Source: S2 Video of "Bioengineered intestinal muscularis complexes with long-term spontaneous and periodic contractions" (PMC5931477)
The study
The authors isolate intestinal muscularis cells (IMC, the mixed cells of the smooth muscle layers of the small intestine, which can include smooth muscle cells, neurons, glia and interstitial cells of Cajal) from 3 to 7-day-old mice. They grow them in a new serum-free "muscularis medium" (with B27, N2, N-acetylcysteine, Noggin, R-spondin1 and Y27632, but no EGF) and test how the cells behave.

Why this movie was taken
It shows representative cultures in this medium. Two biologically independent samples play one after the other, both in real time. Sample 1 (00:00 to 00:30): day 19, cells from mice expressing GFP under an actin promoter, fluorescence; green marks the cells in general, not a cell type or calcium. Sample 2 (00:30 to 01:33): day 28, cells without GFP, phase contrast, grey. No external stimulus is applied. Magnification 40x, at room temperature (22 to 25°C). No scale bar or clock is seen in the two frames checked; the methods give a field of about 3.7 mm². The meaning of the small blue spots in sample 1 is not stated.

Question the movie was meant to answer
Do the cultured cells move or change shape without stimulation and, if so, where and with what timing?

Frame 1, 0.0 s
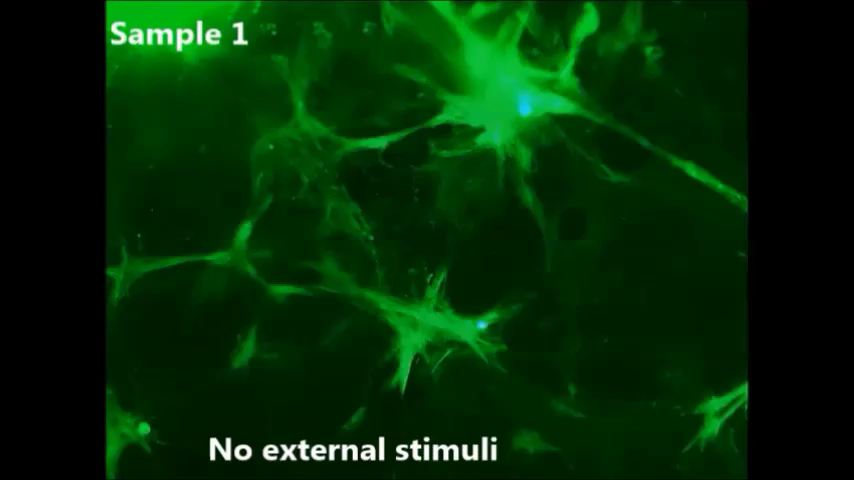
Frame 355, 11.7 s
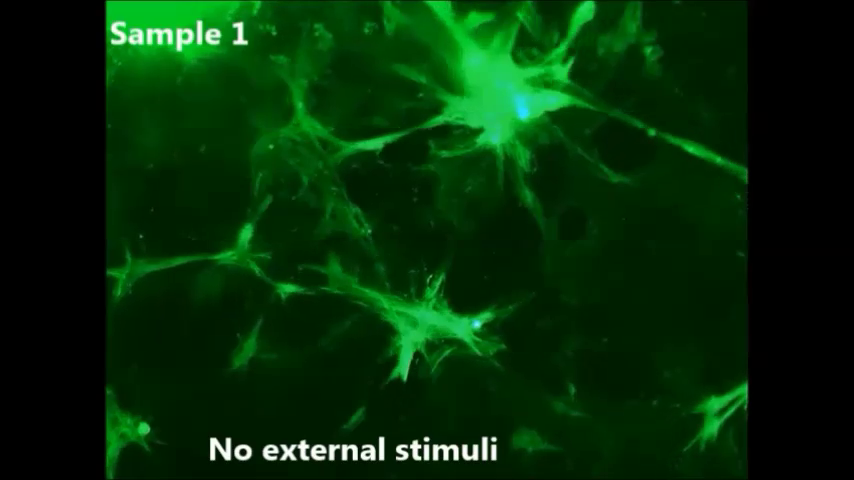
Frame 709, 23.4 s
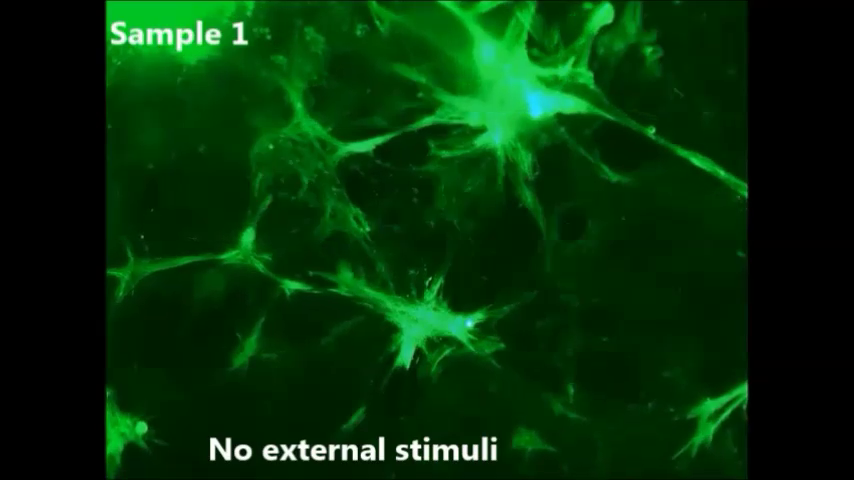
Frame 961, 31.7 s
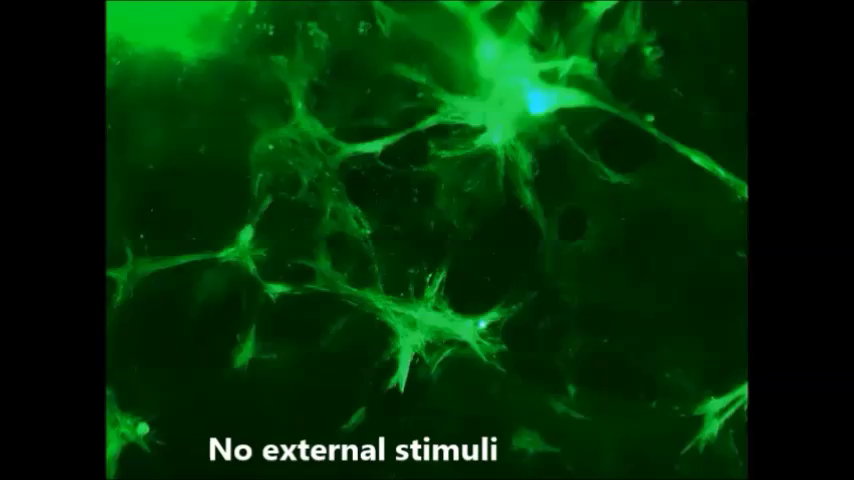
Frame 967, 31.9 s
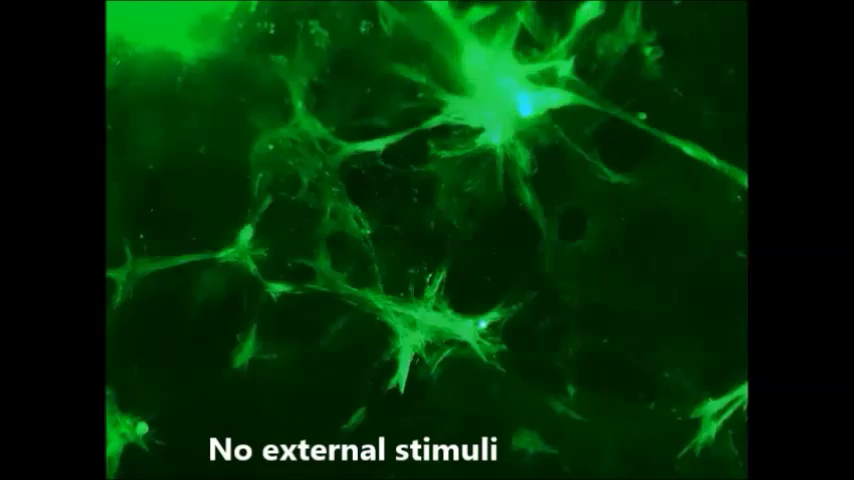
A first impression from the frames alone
The two clusters' only clear timing slips come together and shift toward each other. Frames, as beat times logged in the notes: the lower cluster keeps 3.2 to 3.4 s intervals throughout, except one of 2.8 s (17.5 to 20.3 s). In the same window the large cluster gives its one weak, late beat (19.3 s, after 2.9 s instead of about 2.5 s). The large beat is about 0.4 s late and the lower beat about 0.4 s early, so they move toward each other. The large cluster's next interval is short (2.2 s), so 16.4 to 21.5 s is two normal periods and its clock seems not to have been reset. The lower cluster stays advanced at 23.5, 26.8 and 30.1 s, as if it had been. Inference: the clusters may interact briefly and asymmetrically at one relative phase, electrically or by pull through the bridge. This would be more specific than 'weakly coupled at most'. The limits are a single event and timing errors of 0.1 to 0.2 s.

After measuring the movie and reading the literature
Paired timing slip of two muscle clusters unsupported
Two patches of beating gut muscle seemed to nudge each other's rhythm once, but tracking shows that one patch beat on time though weakly while the other beat about 0.4 s early, which could easily be coincidence.

The tests that would decide this, full-rate tracking of a longer recording and cutting or blocking the bridge, could not be run. What could be run does not support the claim.

Cultured gut muscle clusters beat on their own, and the first reader thought that two linked clusters nudged each other once, each slipping about 0.4 s toward the other. I tracked both in every available frame (0.165 s spacing).

Half of the claim survives. The lower cluster beat early in 1 of 9 intervals: 2.86 s against 3.27 +/- 0.11 s for the other eight, and it stayed about 0.5 s ahead. That is a borderline outlier. The large cluster gave 1 weak beat of 12, but it was not late: it started 2.51 s after the last beat and 2.52 s before the next, exactly its mean. Measures taken later in that beat, such as half rise of the blue spot (2.74, then 2.37 s), do look irregular; I attribute this to a small, slow contraction. With no onset slip, there is no mutual shift.

The weak beat is local. The upper cluster still contracted, while its lower fringe, left arm and the strand toward the bridge did not, and all recovered at the next beat. This looks like one failure to recruit part of a cluster (inference). The paper's own untreated traces show weak beats (Fig 5C and D).

Does the weak beat explain the early one? A pull through the bridge is unlikely: the strand did not move then, whereas strong tugs at 1.57 and 21.40 s did not shorten the lower interval. Full beats at nearby phases also lay in ordinary intervals. Chance overlap of the two odd events is about 0.10.

One hint goes the other way. The 3 of 9 lower intervals holding a late-phase large beat are short (shuffle p = 0.01), but the window was chosen afterwards and the effect rests mainly on this event. The same test in other movies was significant in 0 of 16 directed pairs, though with few intervals and unverified bridges. A regular S9 cluster shows a similar lone early beat, 2.30 s, without any weak beat in its regular neighbour. Late stimuli are known to advance intestinal pacemakers (PMC4740389), and bridged gut organoids to synchronise (PMC12373395), so weak coupling would not surprise; this clip cannot show it.

A confounder remains: the picture brightens by about 7% just before both events. It is not a cut, but lamp and gain cannot be told apart.

The paper measures one dominant frequency per cluster. Verdict: ordinary irregularity and probable coincidence; cause untested.

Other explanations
1. One-way phase advance of the lower cluster by late-phase large beats (about 12%). For: 3 of 9 lower intervals hold a large beat at phase 0.65-0.95, and they are among the shortest (2.86, 3.13, 3.19 s; the other six 3.18-3.46 s); shuffle p = 0.010, shift p = 0.03. Against: the window was chosen after seeing the data; without the event only two cases remain (3.13, 3.19 s), near timing error; the biggest advance goes with the weakest beat; 0 of 16 directed pairs elsewhere show it (low power).

2. Mechanical pull through the bridge (about 3%). For: the strand is clearly pulled at large beats 1.57, 16.37 and 21.40 s. Against: at the event it did not move (rise 4 against 1192 at 21.40 s), and the strong pulls at 1.57 and 21.40 s lay in lower intervals of 3.46 and 3.25 s, not short.

3. Common disturbance at 18.3-18.5 s such as lamp, gain or handling (about 8%). For: a roughly multiplicative 7% brightness step 0.4 s before the weak beat and 1.0 s before the early lower beat. Against: a static feature (dark hole) moved only about 0.2-0.3 px and the large cluster's onset was unaffected; auto-gain or encoding would not touch the cells. Lamp and gain cannot be separated.

4. Splice or dropped frames (about 2%). Against: the lower relaxation passes smoothly through the step (477.5, 478.9, 479.4 px) and the freeze cadence of 32 frames is unbroken. A cut would shift every cluster.

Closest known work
Nearest: PMC12373395 (opened in passages): chick hindgut contractile organoids with different rhythms synchronise when bridged by smooth muscle cells. Same idea of bridged oscillators, but sustained synchrony rather than one slip.
PMC4740389 (opened in passages): weakly coupled ICC oscillators, citing a rabbit intestine phase response that is refractory for half the cycle and fully advanced by about 0.7. Rival 1 would need this form, but full advance means immediate firing and here the lower cluster fired 0.59 s later.
PMC7494877 (opened in passages): in whole small intestine, amplitude dips coincide with dislocations at points of low coupling; repeated and along a gradient, not a single event.
PMC5931477 (source, opened): same culture; coordinated clusters, calcium propagation, variable beat size; no inter-cluster phase analysis found.
PMC8178324 (abstract only): synchronous beating of cardiomyocyte clusters.
Left as new: nothing established.

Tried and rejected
- Full-rate tracking, bridge cutting and gap junction block: needed for the claim, not possible here.
- Splice at 18.5 s: rejected by continuous motion and unbroken freeze cadence.
- Stage drift: dark hole stable to about 0.1 px SD. A second reference patch contained moving cells and was discarded.
- Mechanical bridge test: no bridge motion at the event.
- Late-phase advance: nominally significant in this clip but post hoc and driven by the event; 0 of 16 directed pairs in S9 and S3.
- Automated survey of the opened movies and Sample 2: 88 of 499 intervals off by >12% and 23 of 437 beats weak, but inflated by missed beats and mixed regions; it did not flag this event itself (11.6% by its timing), and Sample 2 gave one usable region.
- One drift script failed and was rerun.

